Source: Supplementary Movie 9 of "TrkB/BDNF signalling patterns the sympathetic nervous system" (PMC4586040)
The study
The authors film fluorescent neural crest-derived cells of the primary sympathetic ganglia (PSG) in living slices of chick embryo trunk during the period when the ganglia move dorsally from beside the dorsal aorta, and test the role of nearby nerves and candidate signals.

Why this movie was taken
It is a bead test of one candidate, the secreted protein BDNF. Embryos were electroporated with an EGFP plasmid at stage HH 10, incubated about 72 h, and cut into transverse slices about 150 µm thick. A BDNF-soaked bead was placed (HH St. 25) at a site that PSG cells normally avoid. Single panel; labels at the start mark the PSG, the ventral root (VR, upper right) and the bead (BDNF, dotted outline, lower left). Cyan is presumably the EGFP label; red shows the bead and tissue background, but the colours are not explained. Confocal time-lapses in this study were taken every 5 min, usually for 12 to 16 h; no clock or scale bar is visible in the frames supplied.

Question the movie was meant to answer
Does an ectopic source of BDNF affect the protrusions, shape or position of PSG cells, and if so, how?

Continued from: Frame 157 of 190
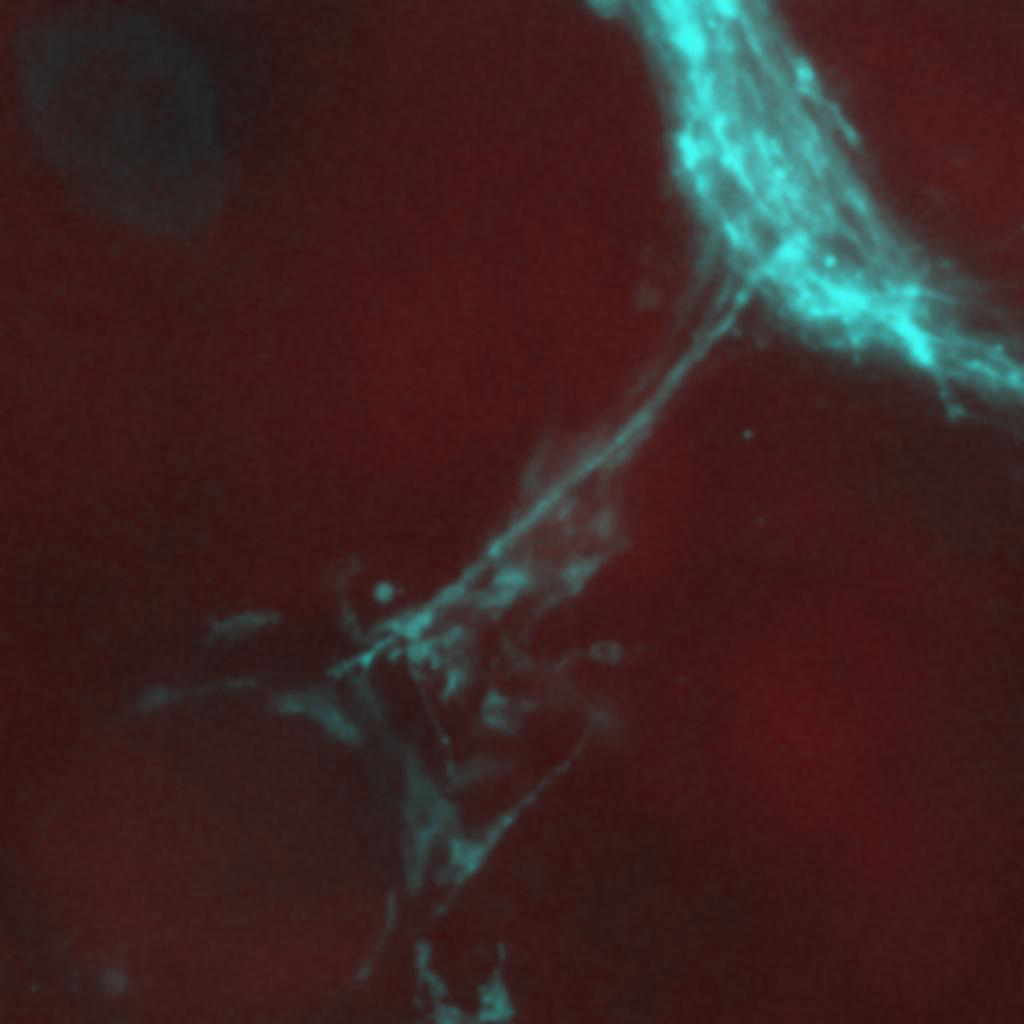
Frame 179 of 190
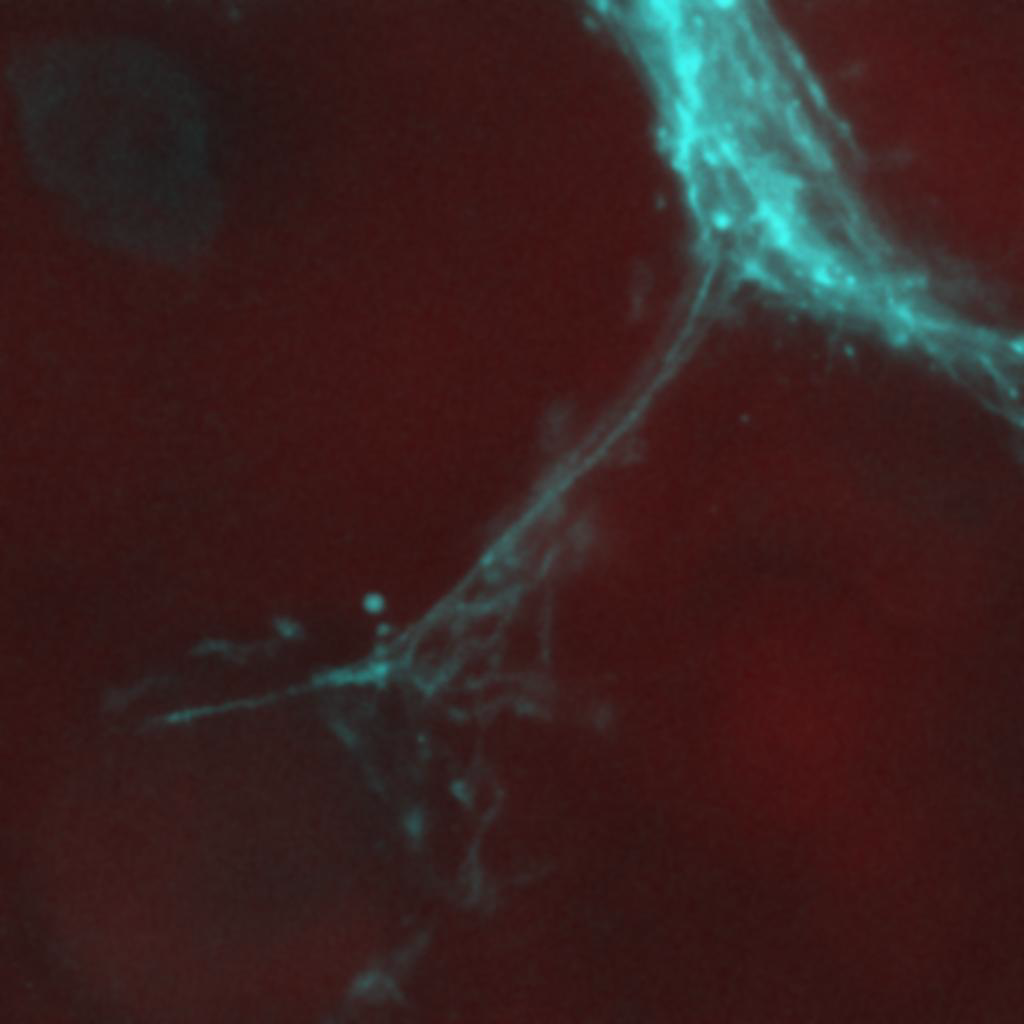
The labelled process at the tip of the ramus strand is growing quickly along the bead's dorsal margin, giving the longest directed extension yet on that side. Its bright end briefly forks, advances slowly, then lengthens much faster into a tapered thread. This pause-then-run pattern fits a growth cone exploring before microtubules enter the chosen branch, though a stretched crest cell remains possible. My frame 157 statement that the tip simply continues an existing path no longer holds: it now bends off the shaft's line. Yet the bend skirts the bead instead of entering it, along the route of earlier slender cells, so BDNF may promote growth while contact guidance steers it.

Core cells loosen into a mesh of thin processes, and the strand's base resolves into curved parallel fibres, probably from re-bundling. Ventrally, the long dorsal process withdraws, and a cell near the bead's ventral side stretches, then compacts with a trailing thread. The root also extends a fine process distally, so outgrowth is not confined to the bead.

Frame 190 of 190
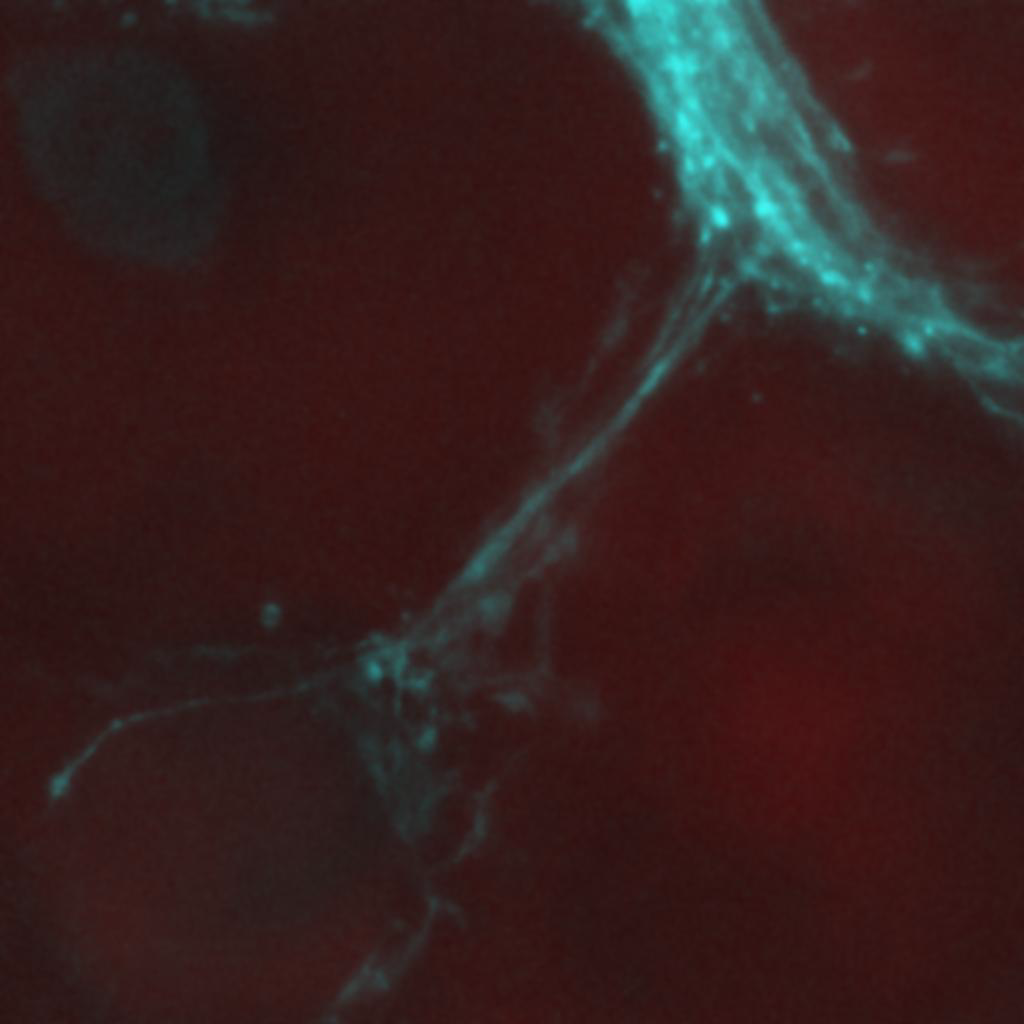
The labelled process from the ramus strand is now curling around the bead, so its tip stays beside the BDNF source rather than growing straight past it. The tip advances quickly at first and bends ventrally, then nearly stalls over the last few frames, forking briefly before it ends as a swelling, while the shaft behind thins and straightens into two segments. This fits a growth cone pausing and pulling on an axon held at an adhesion point. My contact-guidance reading at frame 179 was too one-sided: TrkB-driven attraction and growth along the bead's surface both predict this curve.

PSG cells also spread a thin sheet along the bead's near edge, while the bright junction at the process's base breaks into a punctate mesh. Yet another cell elongates beside the ramus strand, and the ventral cell stretches back toward the ganglion. By the end, the labelled group has spread toward the bead rather than moved there whole: its bead-side margin lies roughly three-quarters of a bead radius closer than at the start, while its opposite margin has moved little more than the root's own drift. BDNF probably promotes protrusion and elongation with some bias toward the bead, but a control bead is needed to separate BDNF from the bead's surface.

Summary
The PSG behaved as a loose, adhesive group of neural crest-derived cells that kept probing their surroundings while fibres linked them to the ventral root. If each frame is one 5-minute step, the movie spans about 15 hours after the opening still (frames 1–11). Early on (frames 13–35, roughly the first 2 h), cells extended and withdrew processes in all directions and remade contacts. By frame 47 (about 3 h), one cell, possibly a daughter of a division at about frame 35, had broken away toward the bead; it later drifted over the bead's flank and blurred instead of rejoining the group. By frame 64, the bead-facing edge was advancing as a group. From frame 88 (about 6.5 h), the ramus strand straightened while other cells moved ventrally along the bead's margin. By frame 104 (just under 8 h), labelled cells formed a continuous band lining the bead's near side. A ventral cell divided at frames 113–117, and its daughters separated. From frames 157 to 190, a long process left the strand's end and curled around the bead. Actin-driven protrusion, adhesion and axonal guidance probably competed throughout, and TrkB could have biased the first.

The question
Partly. Near the BDNF bead, PSG cells shifted from short, transient probes (frames 13–35) to longer, more persistent processes and elongated bodies (frames 64, 100–112, 179–190). Position also changed, by spreading rather than by wholesale relocation: the bead-side margin advanced roughly three-quarters of a bead radius, while the opposite margin moved little more than the root's drift. The bead's visible outline also shifted ventrally, so tissue or bead movement may account for some of the change. In a bead-free film from the same study (Supplementary Movie 5), the ganglion instead gathers into a compact ball at the end of its nerve, which fits attraction or dispersal near this bead. Some cells nevertheless moved ventrally or away, and cells followed the bead's surface closely. Without a control bead or TrkB block here, BDNF's specific role is unproven. TrkB-positive sympathetic precursors were first seen in chick at St. 27 (PMC1805739), later than bead placement at St. 25, which could explain a delayed response but argues against assuming TrkB acted from the start.

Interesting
First, the longest bead-side process appears continuous with the ramus strand and ends in a swelling (frames 179–190). BDNF may attract preganglionic axons as well as PSG cells, so cells might follow axons. I am moderately sure it is an axon; neurofilament and crest-marker staining, separate neural tube labelling and a control bead would test this.

Second, the ramus strand becomes straight and bundled while the labelled cells spread away from the root (frames 112–190). A similar straight bundle forms in the bead-free Supplementary Movie 5, so axon growth and bundling may be enough, and pull from the bead side is not required. Tension remains a guess; laser cutting should produce recoil if it is present.

Third, cells leave ventrally in succession along a similar path beside the bead (frames 44–136), and one divides on the way (frames 113–117). Labelled cells also lie ventral to the ganglion in the bead-free Supplementary Movie 5, so these departures may not depend on BDNF. The division is clear. In culture, BDNF makes older chick sympathoblasts proliferate (PMC1805739), but one certain division cannot show that here; counting mitoses around BDNF and control beads, with lineage markers, would test it.

